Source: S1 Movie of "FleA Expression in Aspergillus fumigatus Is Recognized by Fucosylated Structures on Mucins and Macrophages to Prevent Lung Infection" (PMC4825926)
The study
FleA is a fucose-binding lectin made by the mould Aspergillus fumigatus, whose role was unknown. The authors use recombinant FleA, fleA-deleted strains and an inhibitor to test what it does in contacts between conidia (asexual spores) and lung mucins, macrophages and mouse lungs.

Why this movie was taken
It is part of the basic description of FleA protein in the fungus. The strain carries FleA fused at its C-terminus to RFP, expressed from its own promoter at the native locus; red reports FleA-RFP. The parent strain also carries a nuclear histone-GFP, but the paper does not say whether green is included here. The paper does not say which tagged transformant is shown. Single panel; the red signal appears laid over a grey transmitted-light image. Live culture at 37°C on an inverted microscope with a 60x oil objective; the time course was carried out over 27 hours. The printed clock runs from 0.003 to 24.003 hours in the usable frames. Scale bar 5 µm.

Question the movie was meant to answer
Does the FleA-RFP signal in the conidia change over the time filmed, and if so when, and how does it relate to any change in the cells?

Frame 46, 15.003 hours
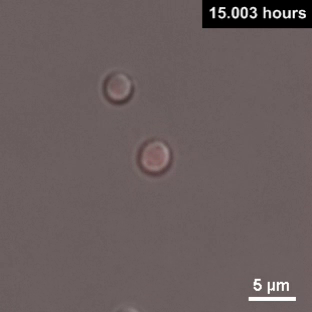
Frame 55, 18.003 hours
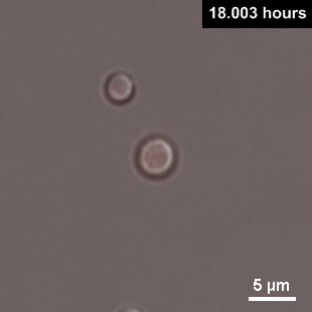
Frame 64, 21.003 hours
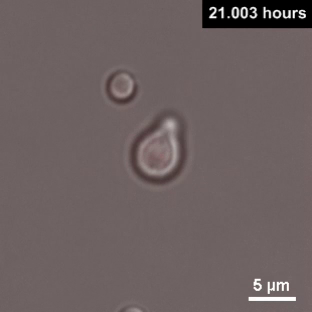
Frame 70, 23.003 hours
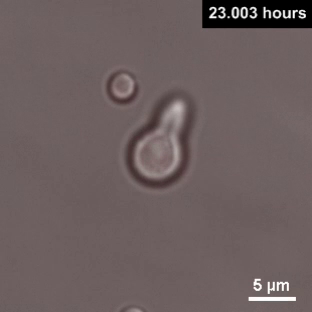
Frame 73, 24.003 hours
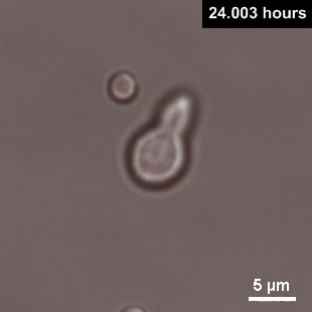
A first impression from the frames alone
Total FleA-RFP falls mainly after swelling has begun, and is mostly gone as the germ tube appears. Seen: after about half a day of nearly constant signal, the label pales from about 16 h and is close to gone by 20 h, while the cell goes from round to teardrop-shaped. My earlier notes put the sum at about half by 18 h and a third by 20 h. Dilution cannot lower a sum. Inference: activation starts breakdown or release of a stored lectin, with no visible replacement, so a fucose-binding protein carried by resting spores would be largely absent from the germling. This is one cell, and changes in focus and tint affect the exact size of the fall.

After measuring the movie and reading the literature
Spore lectin label fades as the spore swells
In the one mould spore that sprouts in this film, a red-tagged sugar-binding protein fades as the cell swells, as the authors already report; spreading through a larger cell explains much of it, and how much protein is truly lost cannot be settled here.

The decisive tests cannot be run here: there is one germinating spore, one dim non-germinating neighbour, no other movie, no z-stack and no raw red channel. The one test that could be run, comparing the fading with simple dilution, came out partly against the claim that the total falls.

The fading itself is real in 1 of 1 germinating spore. Core red falls from about 42 to 7.7 by 20 h, when the germ tube appears, and the sum in a 26-pixel circle falls to about 0.42 of its start. The neighbour keeps about 0.75-0.86 of its sum, so bleaching is unlikely to be the main cause, though it is dim and its value depends on background.

Two parts of the timing change. Both spores drift down about 17% by 14 h, so the signal is not flat until 16 h. The steepest step, 14 to 15 h, coincides with the first measurable swelling, and with an abrupt flattening of the red spot that points to focus. The fall therefore begins with swelling, not clearly after it.

Dilution can lower a sum taken in a finite circle. Expanding the earlier red image with its light conserved cuts the 26-pixel sum from about 21,000 to 15,100 at two-fold. Against that expectation, the spore at 15-19 h holds 0.85-0.92 (14 h start) or 0.76-0.84 (12 h start), and at 20-22 h 0.69-0.77 or 0.60-0.67. The neighbour, without swelling, is itself at 0.84-0.93 of its 12 h value. Net loss by 20-22 h is thus about 0-30%. At 23-24 h the background colour steps, and the answer ranges from strong loss to none, so those frames say nothing about totals.

What is seen: fading in step with swelling. What is inferred: dilution as a major part. What is untested: breakdown, release, and whether other spores do the same.

The source paper reports the main result for two transformants: high in resting spores, low in swollen ones, nearly absent in hyphae, with stills of this very cell, and it suggests shedding. Its fluorescence is per area and its blots load equal protein, so the per-cell total remains open there too. Its supernatant blot does not exclude release in swelling, since swollen spores were about eight times less dense. Antibody staining had shown FleA mainly on conidia, and CcpA-eGFP, another conidial protein, moves to the vacuole during swelling.

Verdict: an ordinary, already reported decline; the added claim about totals is not established.

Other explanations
1. Dilution only, total unchanged. For: 'dilution cannot lower a sum' fails for a finite circle; 2-fold expansion lowers the 26 px sum from about 21,000 to 15,100. From a 14 h start with 30-34 px circles, observed/expected is 0.77-0.93 through 22 h, little below the neighbour. Against: smaller circles and the core stay at 0.52-0.78 at 20-22 h. 30%.
2. Bleaching. For: both spores drift down together to 14 h. Against as main cause: 1 of 1 neighbour under the same exposures keeps about 0.75-0.86 of its sum, but it is dim and part of its red may be tint. As main cause 8%; as a contributor 50%.
3. Defocus only. For: the red flattens abruptly at 14-15 h, and transmitted-light contrast changes from about 12 h. Against: blurring until the core halves still leaves about 18,800 in the 26 px sum, above the 16,300 seen at 15 h and the 10,000 at 20 h. Sole cause 7%; part of the 14-15 h step 70%.
4. Video colour handling. Requantising changes sums by under 6%, but the background step makes 23-24 h unusable.
5. Release to medium. The paper's blot finds FleA only in resting-spore supernatant, but swollen spores were at 1 million/ml against 8.3 million/ml, so weak release could be missed. Untested.
6. Vacuolar breakdown. Precedent in another conidial protein. Untested here.

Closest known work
Nearest: PMC4825926 (source; passages opened): same protein, same cell, same decline. Left as new: only the per-cell total, which this movie cannot settle.
PMC3858362 (opened): antibody to AFL/FleA stains mainly conidia, little or none on hyphae; same end state, no time course.
PMC6168859 (opened): CcpA-eGFP, another conidial wall protein, forms dots during swelling and gathers in the vacuole, 'suggesting protein degradation'; same species and stage, different protein.
PMC6200801 (opened): cites FleA on resting conidia; passages read gave no germination course.
PMC3424117 (opened) and PMC4869263 (opened): germination proteome and transcriptomes; my search terms found nothing on FleA in the main text.

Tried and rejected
A first ring fit locked onto a 4 px inner radius and put centres off the cells; its numbers were discarded. Threshold areas and centroid tracking changed with focus and drifted toward the germ tube; replaced by a check. My first estimate of 20-45% true loss used only a 12 h start and one circle size; varying start, circle and background widened it to about 0-30% after the neighbour's decline. The neighbour is also sensitive to background: with a local ring it falls to 0.64-0.68 of its 12 h sum at 21-22 h, which weakens it as a control. The third spore at the edge gave no usable signal. Searches for a germination time course of FleA by others found none.

